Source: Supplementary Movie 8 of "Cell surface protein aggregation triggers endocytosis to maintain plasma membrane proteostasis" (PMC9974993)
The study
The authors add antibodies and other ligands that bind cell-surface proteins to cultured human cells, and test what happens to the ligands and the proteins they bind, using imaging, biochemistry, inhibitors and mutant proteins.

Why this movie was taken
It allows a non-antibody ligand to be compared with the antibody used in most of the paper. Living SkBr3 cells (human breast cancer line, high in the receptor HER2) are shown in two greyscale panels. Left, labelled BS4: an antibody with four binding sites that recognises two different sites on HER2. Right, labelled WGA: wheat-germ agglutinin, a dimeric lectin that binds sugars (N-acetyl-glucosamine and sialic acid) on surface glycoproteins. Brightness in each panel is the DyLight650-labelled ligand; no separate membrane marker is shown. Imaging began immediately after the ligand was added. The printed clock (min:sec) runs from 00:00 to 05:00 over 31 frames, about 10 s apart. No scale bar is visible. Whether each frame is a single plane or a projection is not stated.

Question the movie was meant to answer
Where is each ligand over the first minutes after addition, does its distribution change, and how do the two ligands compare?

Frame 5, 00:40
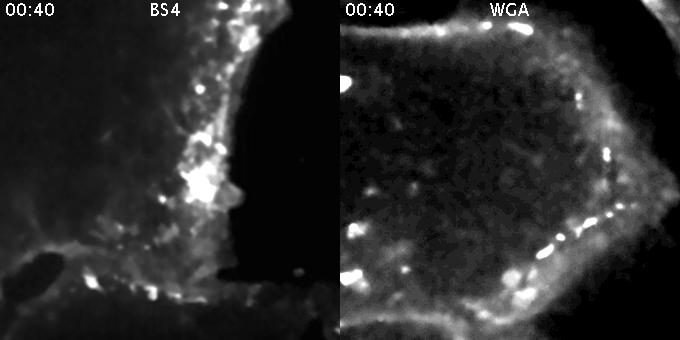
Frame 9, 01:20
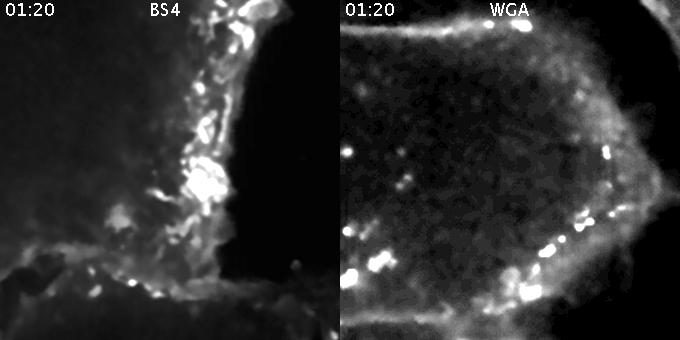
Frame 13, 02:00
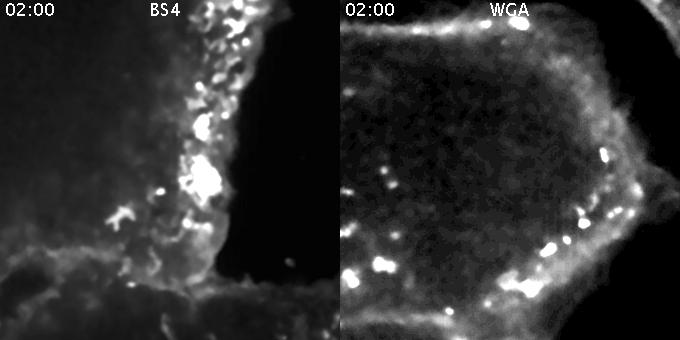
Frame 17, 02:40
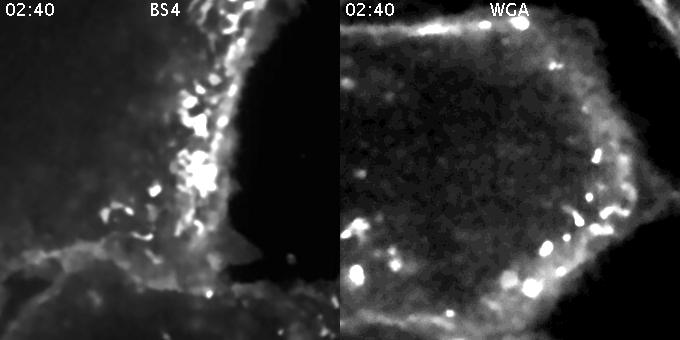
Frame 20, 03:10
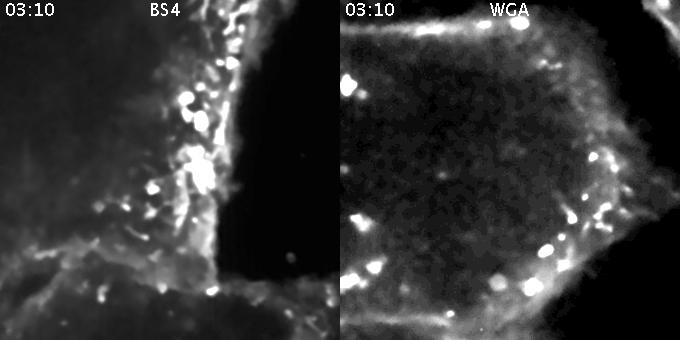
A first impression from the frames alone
Two hazy BS4 patches go through the same sequence: diffuse patch, compact branched body, curved strand, beads. Seen: around 00:40-00:50 two broad, faint patches appear at about the same time. The deep one becomes a compact triangle by 01:20, a branched star by 01:50, an arch by 02:10-02:40, and bead-like ends by 03:00. The one below the mass goes from haze to lace to short strands by 01:30 and to separate pieces by 02:20-02:40. The notes treat the deep patch as one object coming into focus; a second patch following a similar path makes focus alone less likely. Inference: a flat piece of membrane (a collapsed ruffle, a dorsal fold or a flattened invagination) may contract, tubulate and then pearl. Receptor crosslinking could drive the condensation by pulling HER2-rich membrane together. Ordinary ruffle collapse would be the simpler explanation.

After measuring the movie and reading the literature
One hazy antibody patch shrinks, bends, splits up
In one of two named places in a living cancer cell, a faint patch of HER2-bound antibody gathers within about a minute into a bright body, bends into an arch and splits into beads; the second patch shares only the early steps, and the cause is untested.

Only one of the two patches does what was claimed, and what drives it cannot be tested here: no monovalent ligand, inhibitor or membrane marker accompanies this movie.

SkBr3 cells carry much HER2, and the four-armed antibody BS4 crosslinks it. In the deep patch the half-maximum area falls from 446 to 234 pixels between frames 8 and 15 as a compact body becomes an arch, which then splits into two beads that drift apart. Its signal first rises 1.7-fold, stays near level while the shape changes, and halves after splitting, so a fixed amount of antibody being gathered is shown for the middle stage only. The second patch goes from haze to lace to strands, then joins a bar beside the bright mass; the 'separate pieces' belong to another strand.

Focus alone is a poor account. Blurring the later shapes does not recreate the haze (R2 0.48-0.78), whereas the same fit recovers an artificially blurred frame at 0.995 or better. A sheet tipping upright remains possible.

The ordinary explanation fits best: thin receptor-rich membrane near a motile margin collapses, folds and breaks up while antibody is still binding. The authors report BS4 gathering into spots within 2-5 minutes, swept by lamellipodia and taken up by folding cups. They do not describe this order of shapes, and their time-colour projection of the same panels hides it. In macrophages, collapsing cups become tubules. What is left as new is one patch's sequence.

The full sequence was found in none of five other movies. The early step, haze to compact patch, was found once, in Movie 6. There the membrane marker was hardly raised: 0.99 to 1.16 inside against outside, within chance in nine of ten frames, where a 30% gain would have read at least 1.22. That would suit HER2 clustering within the membrane. But frame 15 exceeds chance, later frames lean high, and bright unmarked neighbours border the spot and could lie over it. Clusters left by a ruffle in the same cell also read only 1.04 to 1.50. It is a lead from one event.

WGA, also a crosslinker, shows one similar veil breaking up, though its signal falls as it shrinks. A loose automatic search found shrinking hazes at like rates in BS4, WGA and Movie 1, so the early step is common. That the strand is a tube and the beads are vesicles is inference. A stack with a marker in every cell, comparing BS4 with a Fab, would settle it.

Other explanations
1. HER2 clustering in the plane of the membrane by crosslinking, little folding (about 18%). For: BS4 aggregates HER2 in 1-2.5 min (Fig. 3b,c); small GFP gain in Movie 6. Against: one event, marker noisy and fading, projection, slight gain at frames 15-20; the arch and splitting look mechanical; WGA also crosslinks, so the two panels cannot isolate it. Later BS4 clusters left by a ruffle in the GFP cell also read only 1.04-1.50, so low GFP does not by itself exclude folding.
2. A neighbour's thin lamella above or below the cell (about 12%). For: both sites lie near another cell, an overlap wedge is visible, and GFP-negative bright neighbours border the Movie 6 event, which also explains flat GFP. Against: the deep patch lies inland of the visible wedge.
3. Focus or tilt alone (about 9%). Against focus: blurring later frames to imitate frame 8 gives R2 0.78, 0.71, 0.60 (frames 12, 13, 15) and 0.48-0.66 for frame 7, at the sigma limit of 8 px; adjacent frames give 0.87-0.92. Positive control: artificially blurred frames are recovered at R2 0.995-0.998 with the right sigma. Live stacks spanned 3.6 um. Limits: Gaussian blur is not real defocus, the shape may also change, Movie 8 is not stated to be a projection, and a sheet tilting upright would narrow and brighten.
4. Binding growth alone (about 3%): may explain the rise at frames 7-10, not area loss or splitting.

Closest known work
Nearest opened: PMC9974993 (source). Same cells, ligand and timescale, diffuse BS4 gathering into spots, folding cups. What is left as new is only the order of shapes in one patch: haze, compact body, arch, beads.
PMC8203412 (opened): in macrophages most unclosed macropinocytic cups collapse and turn into Rab10-positive tubules within minutes. Same: a cup remnant shrinking into tubules. Differs: cell type, mostly optogenetic Rac1, long centripetal tubules, no crosslinking ligand.
PMC5601125 (opened): trastuzumab puts ERBB2 into peripheral patches and circular dorsal ruffles in SK-BR-3. Differs: fixed cells, slower, no beads in the passages read.
PMC10011572 (opened in part): a biparatopic anti-HER2 antibody makes HER2 caps and clusters on SK-BR-3. Differs: no patch-to-bead dynamics in the passages read.
PMC8042924 (not opened, abstract): lattice light-sheet of Rac1-induced ruffles.

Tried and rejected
Blur of later shapes to mimic the haze: poor fits, with a positive control that passes, so focus alone rejected. Relative edge sharpness of neighbouring structures: no common trend. Fixed-box areas were confounded by neighbours, so the deep patch was tracked. Automatic haze-to-compact search: 214 of 1233 candidate windows in BS4, 75 of 685 in WGA, 73 of 434 in Movie 1 (overlapping windows, no false-positive estimate). It flagged both patches, but similar rates elsewhere (17%, 11%, 17%) mean the early step is not distinctive and gives no ligand difference; this counts against treating it as special. WGA strand: box area 1074 px at frame 18 to 545 px at frame 31, with integrated signal also falling (283k to 169k) and heavy saturation, so conserved condensation is not shown there.

